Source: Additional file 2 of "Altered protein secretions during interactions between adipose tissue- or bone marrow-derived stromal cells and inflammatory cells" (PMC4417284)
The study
The authors transplant stromal cells from adipose tissue (ASCs) or bone marrow (ST2 line) into mouse ears and examine how the transplants and inflammatory cells interact.

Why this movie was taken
It is the live-imaging part for ASCs. C57BL/6 mice were irradiated (6 Gy) and injected intravenously with bone marrow cells (BMCs) from CAG-eGFP mice; one day later ASCs were transplanted intradermally into the ear (2 million cells in 5 µL). Green: GFP+ BMCs. Red: PKH26, a lipophilic membrane dye labelling the ASCs. The ear was imaged under isoflurane with an Olympus OV110 in vivo fluorescence system. One panel, with successive clips carrying printed captions: vessels just after BMC injection; just after ASC transplantation; the transplantation site on day 7; a magnified view. These are separate clips, not one continuous recording. Frame interval and scale are not given. The paper does not identify the yellow-orange spots. Whether these ears were also hole-punched is unclear.

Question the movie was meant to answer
Where are the GFP+ BMCs, and how do they behave, before and after ASC transplantation?

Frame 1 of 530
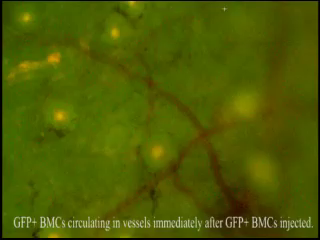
The mouse ear is two thin sheets of skin around cartilage, and its dermal vessels carry the injected marrow cells through the tissue. The 6 Gy irradiation depletes the host's own blood-forming cells, so CAG-eGFP marrow cells can engraft and supply traceable leukocytes. Normally such cells travel in the bloodstream, and inflamed endothelium slows and captures some of them, letting them crawl into the tissue. The experiment asks whether an intradermal deposit of PKH26-labelled ASCs changes where these cells go.

Here the ear is at its baseline, just after marrow injection and before any ASCs. Two dermal vessels meet in an X, probably one crossing over the other, and one of them runs on into a diffuse dark patch. They stand out dark against the glowing dermis, probably because haemoglobin absorbs the light. I cannot pick out a GFP+ cell inside them: circulating cells may be too fast, sparse or dim for one still, so flow must be judged from later frames.

The haloed spots scattered between vessels are bright in both channels and cannot be transplanted ASCs at this stage. They are probably autofluorescent hair follicles with their sebaceous glands, though the paper does not identify them. The small dark branched patches are probably melanin-bearing cells, common in C57BL/6 ear skin.

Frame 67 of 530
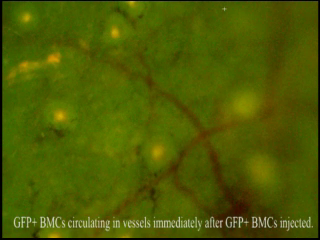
GFP+ marrow cells are already travelling in the ear's blood vessels, so the injected cells have reached the skin circulation. Faint GFP-only bodies pass along the long vessel, through the crossing and toward the dark patch, each new image finding them roughly one vessel width further on. A brighter one runs down the other vessel of the X in much larger steps, a slow one drifts near the long vessel's upstream end, and others approach the dark patch from its far side. They mostly follow the vessels, and each advances one way over successive images, which noise would not do.

The cells in the long vessel stay compact while some in the crossing vessel smear into streaks, so blood probably runs faster there, perhaps in an arteriole crossing a venule. The slower cells may be rolling: in normal mouse ear lobes, neutrophils roll at about 57 µm/s (PMC7700516). Without a scale or frame interval, rolling cannot be told from slow free flow.

I see no GFP+ cell settle on a wall or enter the dermis, as expected of quiet endothelium. The vessels keep their calibre and the haloed spots stay fixed, which supports follicles rather than blood cells.

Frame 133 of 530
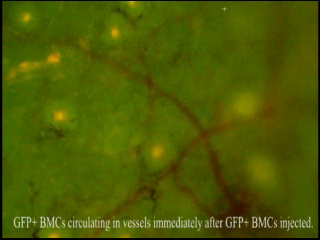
One GFP+ marrow cell, already under way, can now be traced as a nearly continuous path down the long vessel, through the crossing and into the margin of the dark patch. It advances by about one vessel width with each new image and stays compact, so it neither arrests nor leaves the lumen. This steady, slow passage fits a leukocyte rolling or carried in a quiet venule.

In the vessel crossing it, other GFP+ cells appear as long streaks that leap several vessel widths between images and head away from the patch, roughly four to five times faster. The two vessels therefore carry separate streams with different flow, which supports a crossing rather than a junction.

Cells also enter the dark patch from its far side, more slowly, and fade there. Two streams reaching one blurred, blood-dark spot suggest vessels joining or dipping deeper out of focus, rather than a pool of leaked blood; the patch itself neither spreads nor clears. The branched dark patches keep their shape, consistent with resident pigment cells. No GFP+ cell enters the dermis.

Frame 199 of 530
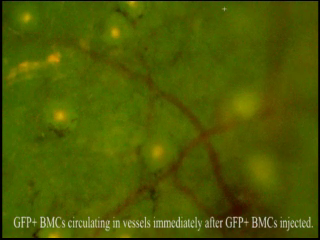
GFP+ marrow cells keep circulating through the ear. A faint cell comes down the long vessel, passes the crossing and becomes much brighter where the vessel meets the dark patch, then fades inside the patch, as a cell would on coming into focus and then sinking out of it. Another follows the same course later. The small variations along the vessel thus have a direction: they are cells passing one after another toward the patch, few at any moment.

Beyond the patch, a blurred GFP+ body enters from its far side, then almost stops and stays put. This could be a leukocyte arresting on a vessel wall or one slowing in a deep vessel, but it is too far out of focus to tell which, or whether it is a single cell.

The vessels hold their width, so there is no sign of acute constriction or dilation, and no GFP+ cell is seen crossing into the dermis. Before any ASCs are present, this skin therefore receives marrow-derived cells without detectably accumulating them. Build-up in the later clips could reflect the transplant, but also the needle injury or the extra days for engraftment.

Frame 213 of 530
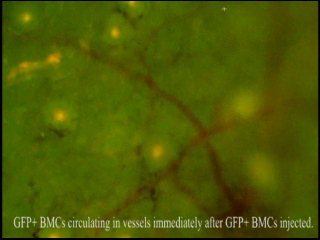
GFP+ marrow cells are still passing through the ear vessels as this baseline clip ends. One bright cell reaches the point where the long vessel meets the dark patch and fades into it, fainter ones follow upstream, and a streak again marks faster passage in the crossing vessel. Another cell brightens briefly near a small upper branch, but it is not seen long enough to follow.

The blurred GFP+ body beyond the dark patch stays where it stopped, which strengthens the case for a cell held on a vessel wall. It lies in the part of the ear that is out of focus, probably because the tissue curves there, so neither its vessel nor its identity can be confirmed.

Along the sharper vessel segments no cell lodges, and none enters the dermis. Baseline skin therefore shows traffic with, at most, one possible arrest.

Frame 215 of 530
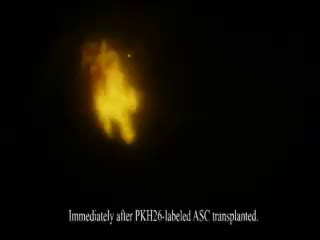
The transplant is now in place. The injected ASCs sit in the ear skin as one dense, lobed mass, brightest in its body and drawn into two blunt prongs at one end. This is a new clip, so the switch from baseline skin is not a change the tissue made while we watched. So soon after injection, the shape probably reflects cell suspension forced between collagen bundles, since ASCs would need hours to crawl that far.

PKH26 sits in the cell membranes, and with up to 2 million cells packed together its signal is intense. The mass also registers in the GFP channel, most likely through spillover or saturation, so this overlap is not evidence that marrow cells have already entered. The dimmer end may hold fewer or deeper cells.

The vessels and dermis are no longer visible, probably because the exposure suits the bright graft, so absent GFP+ cells prove little. One isolated speck beside the graft cannot be identified.

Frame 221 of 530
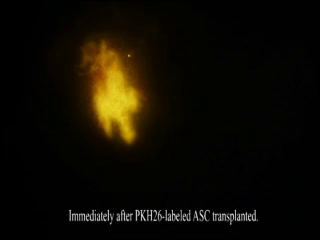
The freshly injected ASC graft is shown here as a still picture, so its steady outline cannot tell us whether cells spread, leak or migrate. The faint wisps that become clearer at the dimmer end, and the grainier body, are the video picture sharpening after the cut.

The wisps do show how the injection was laid down. The suspension thins out at that end, probably into small gaps between collagen bundles or back along the needle track. This favours fewer labelled cells there over greater depth alone, since deeper cells should look smoothly blurred. The graininess is too coarse to resolve single ASCs.

The isolated speck could be a small clump of stray ASCs, a fixed skin structure, debris or even a cell caught in passing, because a still cannot show whether it moves. No separate GFP+ marrow cell can be picked out at the graft, and the intense PKH26 signal would hide a dim one.

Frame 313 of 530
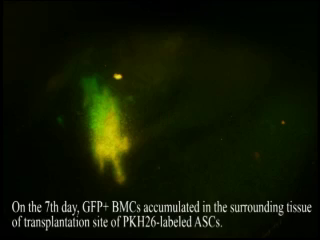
By day 7, GFP+ marrow-derived cells appear to have gathered at the graft. GFP signal without matching PKH26 fills the formerly dim, wispy end and runs down one flank. Spillover from PKH26 cannot easily explain this zone, where GFP is about twice the PKH26 signal at the far end, although autofluorescence from injured tissue could contribute. This is a separate clip, so the cells' arrival and route were not seen.

The ASC deposit keeps its two prongs and side lobe, so much of the label has stayed put, but the PKH26-bright area is about half as large and the wispy end has nearly lost it. Dye loss, cell death or dispersal could do this, as could a different exposure. Persisting label does not prove survival either, because macrophages can take up PKH26 from dead cells. The lopsided GFP suggests recruitment through nearby vessels or along the needle track. Monocytes and macrophages are likely candidates, but GFP does not identify cell type, and needle injury alone could attract them. In the doubly bright core, mixing of the two populations cannot be separated from spillover.

A bright spot lies on the same side as the earlier speck, but it is several times larger and sits further from the graft's prongs, so it may not be the same object.

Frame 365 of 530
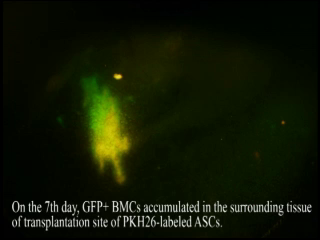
The GFP+ population at the day-7 graft is again shown as a still, so its unchanging boundary with the doubly bright core says nothing about whether cells are moving or held. What it does show is distribution: GFP-dominant tissue caps one end and one flank of the ASC deposit.

Two faint GFP-only patches lie apart from the graft, one on each side. They could be small groups of marrow-derived cells around nearby vessels or in the dermis, but autofluorescence is possible and no vessels are clear enough to place them. Fine grains fringe the flank opposite the GFP-rich one and may be scattered cells.

The caption places the GFP+ cells in the surrounding tissue. The picture supports this mainly at one end and along one flank, not as a complete ring. In the authors' companion movie of a punched ear at day 7, with no ASCs mentioned, GFP surrounds the whole hole. Injury alone can therefore gather these cells, and here local access or the needle track probably shapes the response as well as any signal from the ASCs.

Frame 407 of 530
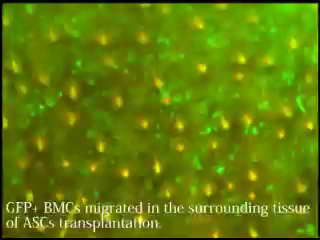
In this magnified clip, GFP+ marrow-derived cells appear as separate bodies scattered through the skin around the graft, whereas in the baseline clip the few detectable ones were nearly all passing along vessels. This supports separate cells as part of the day-7 GFP signal, which autofluorescence alone would explain less well. Some are compact and others are elongated or irregular, as expected of a mixture of rounded leukocytes and spread macrophage- or dendritic-like cells, but shape at this resolution cannot identify them. They form loose clusters and short rows, perhaps along small vessels, which are not visible here. The diffuse GFP glow, stronger on one side, may come from cells out of focus.

The yellow-orange spots are regularly spaced and many taper along a similar axis. That fits autofluorescent follicles, like those seen before transplantation, better than dispersed ASCs, although some PKH26-labelled cells could be among them.

The caption says the GFP+ cells migrated; a single view shows where they are, not how they moved.

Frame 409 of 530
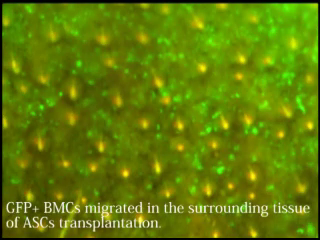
The marrow-derived GFP+ cells now look far more numerous, but this is the video picture sharpening after the cut, not an influx. The cells already visible, such as the elongated one and the cluster beside a follicle-like spot, keep their places and shapes while dimmer dots resolve between them.

The skin therefore holds more small GFP+ bodies than I first described, and part of what I called diffuse glow consists of them. They lie both beside the follicle-like spots and in the dermis between, so the infiltrate is dispersed rather than confined to follicles or clear vessel tracks. They are denser toward one side, perhaps toward the graft or a supplying vessel, but neither is visible here. Some dots may be parts of spread cells rather than whole leukocytes.

Several yellow-orange spots now show a fine, tapering tail, like a hair shaft leaving its follicle, which strengthens that reading over dispersed ASCs.

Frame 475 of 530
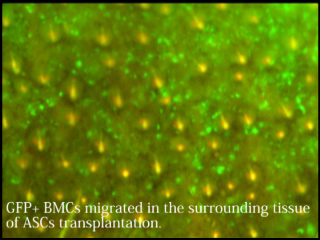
The day-7 skin now shows two GFP+ populations: most cells stay lodged while a minority travels along narrow shared tracks. Of about 190 bodies that can be resolved, roughly nine in ten keep their place and brightness, including the elongated cell and the clusters beside follicle-like spots. Those are probably cells held in the dermis or on vessel walls.

The travellers move in single file along curved, branching lanes, all one way within a lane, and lanes from both sides of the field lead toward the row above the central follicle-like pair. One bright cell in that row advances two to three of its own widths, nearly the spacing between neighbouring follicle-like spots; others shift in lanes to either side. Some slow and start again, so the motion is stop-and-go rather than a smooth drift.

Shared, merging lanes indicate vessels, probably collecting venules, though lymphatics, which also carry leukocytes in inflamed mouse ears (PMC6440485), are possible. Cells homing through open dermis would follow more scattered paths. In mice, monocytes crawl along dermal vessels at about 17 µm/min (PMC5742122), far slower than rolling; with no frame interval I cannot choose between them. I see no cell clearly leave a lane for the tissue.

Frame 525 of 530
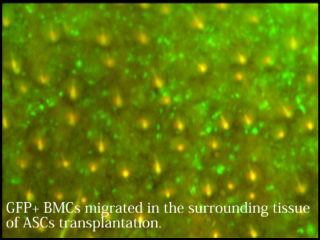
GFP+ marrow-derived cells keep travelling along the same branching lanes while most of their neighbours stay lodged. The bright cell above the central follicle-like pair creeps on by about one cell width, pausing on the way, and another comes up close behind it. Cells in the lanes on either side also continue toward the shared row, so the movement found earlier was real and belongs to many cells.

Slowing and bunching inside a vessel fit leukocytes gripping and releasing the wall, the step before they can enter tissue. Crowding in a narrow vessel could look the same. The lodged cells beside the follicle-like spots and in the dermis between them do not shift, and no mover is seen to join them, so exit from the vessels remains unobserved.

The lanes give the travellers a common direction, but with the graft out of view this cannot be called migration toward the ASCs. Together, the clips support marrow-derived cells both passing through and held in the skin around the graft by day 7. Without a sham-injected ear imaged at the same time, the movie cannot separate recruitment by ASCs from needle injury or the longer time for engraftment.

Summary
Vessels deliver marrow-derived leukocytes to ear skin, and inflammatory signals normally make endothelium capture them and let them enter the dermis. Irradiation and CAG-eGFP marrow make these cells traceable. Just after marrow injection (frames 1–213), GFP+ cells passed along two crossing vessels, compact and slow in one, streaked and roughly four to five times faster in the other. None was seen to enter tissue, and one blurred body may have arrested. Just after transplantation, about a day later (frames 215–221), a still picture shows PKH26-labelled ASCs in one dense, pronged deposit. By day 7, another still (frames 313–365) shows the deposit's general shape kept, with less PKH26-bright area, and GFP without matching PKH26 at one end and flank. In the magnified clip (frames 407–525), many GFP+ bodies lay among yellow-orange spots that are probably autofluorescent follicles. About nine in ten stayed put, while a minority moved in single file, stop-and-go, along branching, merging lanes that are probably vessels. Frame interval and scale are unknown, so no absolute speeds can be given.

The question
The movie answers much of this. Before transplantation, GFP+ cells circulate in skin vessels, as the caption says, without detectable build-up in the dermis (frames 1–213). Just after transplantation, frames 215–221 cannot locate GFP+ cells: the intense graft registers in both channels, surrounding tissue is dark, and the picture is a still. By day 7, GFP+ cells probably lie beside the graft, mainly at one end and flank (frames 313–365), and the magnified view shows them both lodged in skin and moving slowly along vessel-like lanes (frames 407–525). Movement within lanes is seen; exit into tissue and migration toward the ASCs are not. Without a sham-injected ear, ASC-specific recruitment is unproven, and the authors' companion movie shows GFP around a punched hole at day 7 with no ASCs mentioned, so injury alone may suffice.

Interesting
1. GFP was lopsided around the day-7 graft (frames 313–365), whereas it ringed the whole wound in the punched ear. Marrow-derived cells may enter through nearby vessels or follow the needle track. I am fairly sure of the asymmetry, unsure of its cause. Label vessels, vary needle direction, include vehicle-injected ears and image daily.

2. The PKH26 deposit broadly kept its outline to day 7, but its bright area roughly halved. ASCs may have stayed, or macrophages may have taken up dye from dead ones; exposure may also differ between clips. I am confident that label persisted, not that cells survived. Transplant ASCs carrying a genetic reporter plus PKH26, then stain sections for F4/80 and cleaved caspase-3.

3. At day 7, GFP+ cells moved one way along merging lanes, pausing and bunching (frames 409–525). They could be leukocytes rolling or crawling in venules, or cells in lymphatics. I am confident of the shared lanes, unsure of the vessel type and of the mode of movement. Repeat with known frame intervals, label blood vessels and lymphatics (CD31, LYVE-1), and block selectins or LFA-1 to see whether the cells speed up or detach.

